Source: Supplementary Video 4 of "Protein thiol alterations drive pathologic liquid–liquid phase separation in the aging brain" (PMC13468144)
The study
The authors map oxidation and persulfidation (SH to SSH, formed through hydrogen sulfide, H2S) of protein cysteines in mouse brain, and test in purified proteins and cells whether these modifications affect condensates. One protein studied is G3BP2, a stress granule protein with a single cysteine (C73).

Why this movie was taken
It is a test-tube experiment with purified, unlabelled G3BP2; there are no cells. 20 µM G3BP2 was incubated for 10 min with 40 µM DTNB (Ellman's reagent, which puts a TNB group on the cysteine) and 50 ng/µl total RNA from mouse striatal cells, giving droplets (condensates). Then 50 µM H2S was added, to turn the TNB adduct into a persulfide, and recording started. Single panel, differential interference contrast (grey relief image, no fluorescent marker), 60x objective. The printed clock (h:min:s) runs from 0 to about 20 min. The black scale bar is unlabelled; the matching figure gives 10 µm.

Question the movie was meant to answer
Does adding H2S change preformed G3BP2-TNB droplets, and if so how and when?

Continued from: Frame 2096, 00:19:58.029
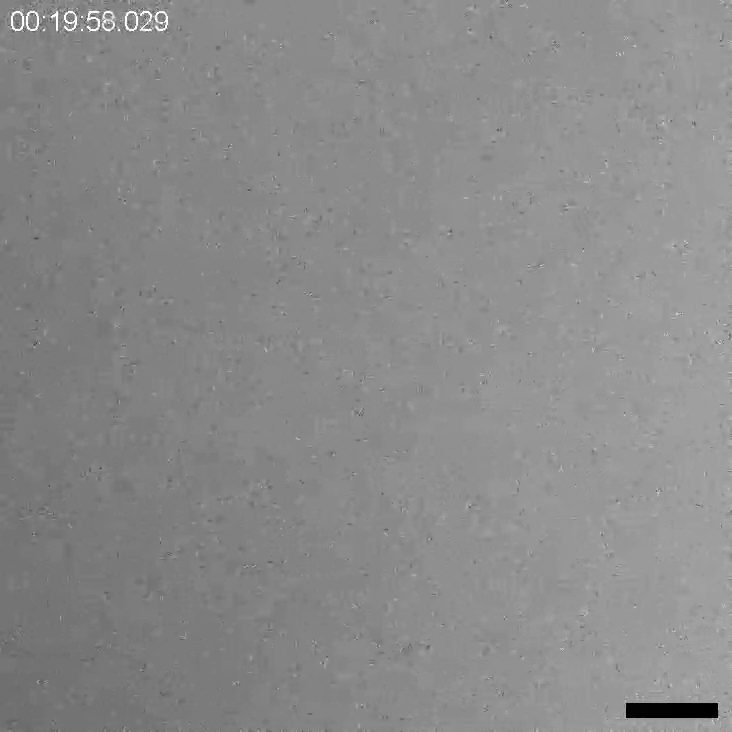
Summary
Purified G3BP2, with TNB expected on its single cysteine C73, and RNA form a network of weak contacts that separates from solution as liquid droplets. For about three minutes after H2S addition, settled droplets keep their width to within about 1%. From 3 to 4 min those that receive no new material narrow slowly and together: by about 4% at 5.5 min, 9 to 10% at 8 min and nearly 20% at 10 min, by which time a little under half of their volume is gone. The largest goes from about 4.2 µm to 3.9 at 8 min, 3.5 at 10 min and 3.1 at 12.5 min. Meanwhile suspended droplets drift, settle and sometimes fuse: three fusions between about 3 min 10 s and 4 min 30 s, one at 6 min 20 s and one from 9 min 12 s each end in a single, larger body, so the contacts can still rearrange. Until about 10 min relief for a given size falls little. It then weakens, and from 12.5 to 15 min width barely changes while relief drops to about half or less, as if the dense phase is becoming dilute or the droplet is flattening. Faint remnants stay in place to about 18 min 40 s and are almost all gone by 19 min 33 s. Loss of TNB and formation of persulfide at C73 probably weaken the network, but the movie shows only its physical state.

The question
Yes: preformed G3BP2-TNB droplets dissolve after H2S addition. They are stable for about three minutes, then shrink too slowly to notice by eye until 8 to 10 min, then fade, and the field is essentially empty at 19 min 58 s. The frames at 0 and 2.5 min show unchanged droplets, 5.5 and 8 min slight but uniform shrinkage, and 10 and 12.5 min obvious shrinkage with fading. They fade in place, without visible cavities, splitting or hardening. Compression hides weak relief, which makes the later fading look more abrupt than it is. The movie answers "how and when" clearly at the droplet level, but cause only partly: it has no H2S-free control, the companion H2S movies are of cells rather than purified protein, and it cannot distinguish TNB loss from persulfide gain or confirm either reaction.

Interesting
First, large and small droplets begin to shrink together after a short delay. That argues against ripening and suggests that the whole solution changes, with the concentration needed for phase separation rising as C73 is exchanged. Leftover DTNB consuming H2S could cause the delay. Confidence is moderate; follow TNB release by absorbance and C73 by mass spectrometry alongside imaging, varying H2S and removing excess DTNB, and include a no-H2S control.

Second, the droplets first shrink at nearly constant density and later thin at nearly constant width. The dense phase may stay well defined until conditions approach the limit of phase separation and then become dilute, although flattening on glass and compression could contribute. Confidence is low to moderate; labelled protein and RNA in confocal stacks, or quantitative phase imaging, would separate volume from concentration and show which component leaves first.

Third, a droplet that settles at lower right by about 12 min 56 s, probably merging with a smaller one, still has about 40% of its 13 min relief at 18 min, against roughly 20 to 30% for the largest and typical droplets. Suspended droplets may change later than settled ones, or the glass may speed loss. Confidence is low, from one droplet; compare droplets of matched size on passivated glass and in suspension.

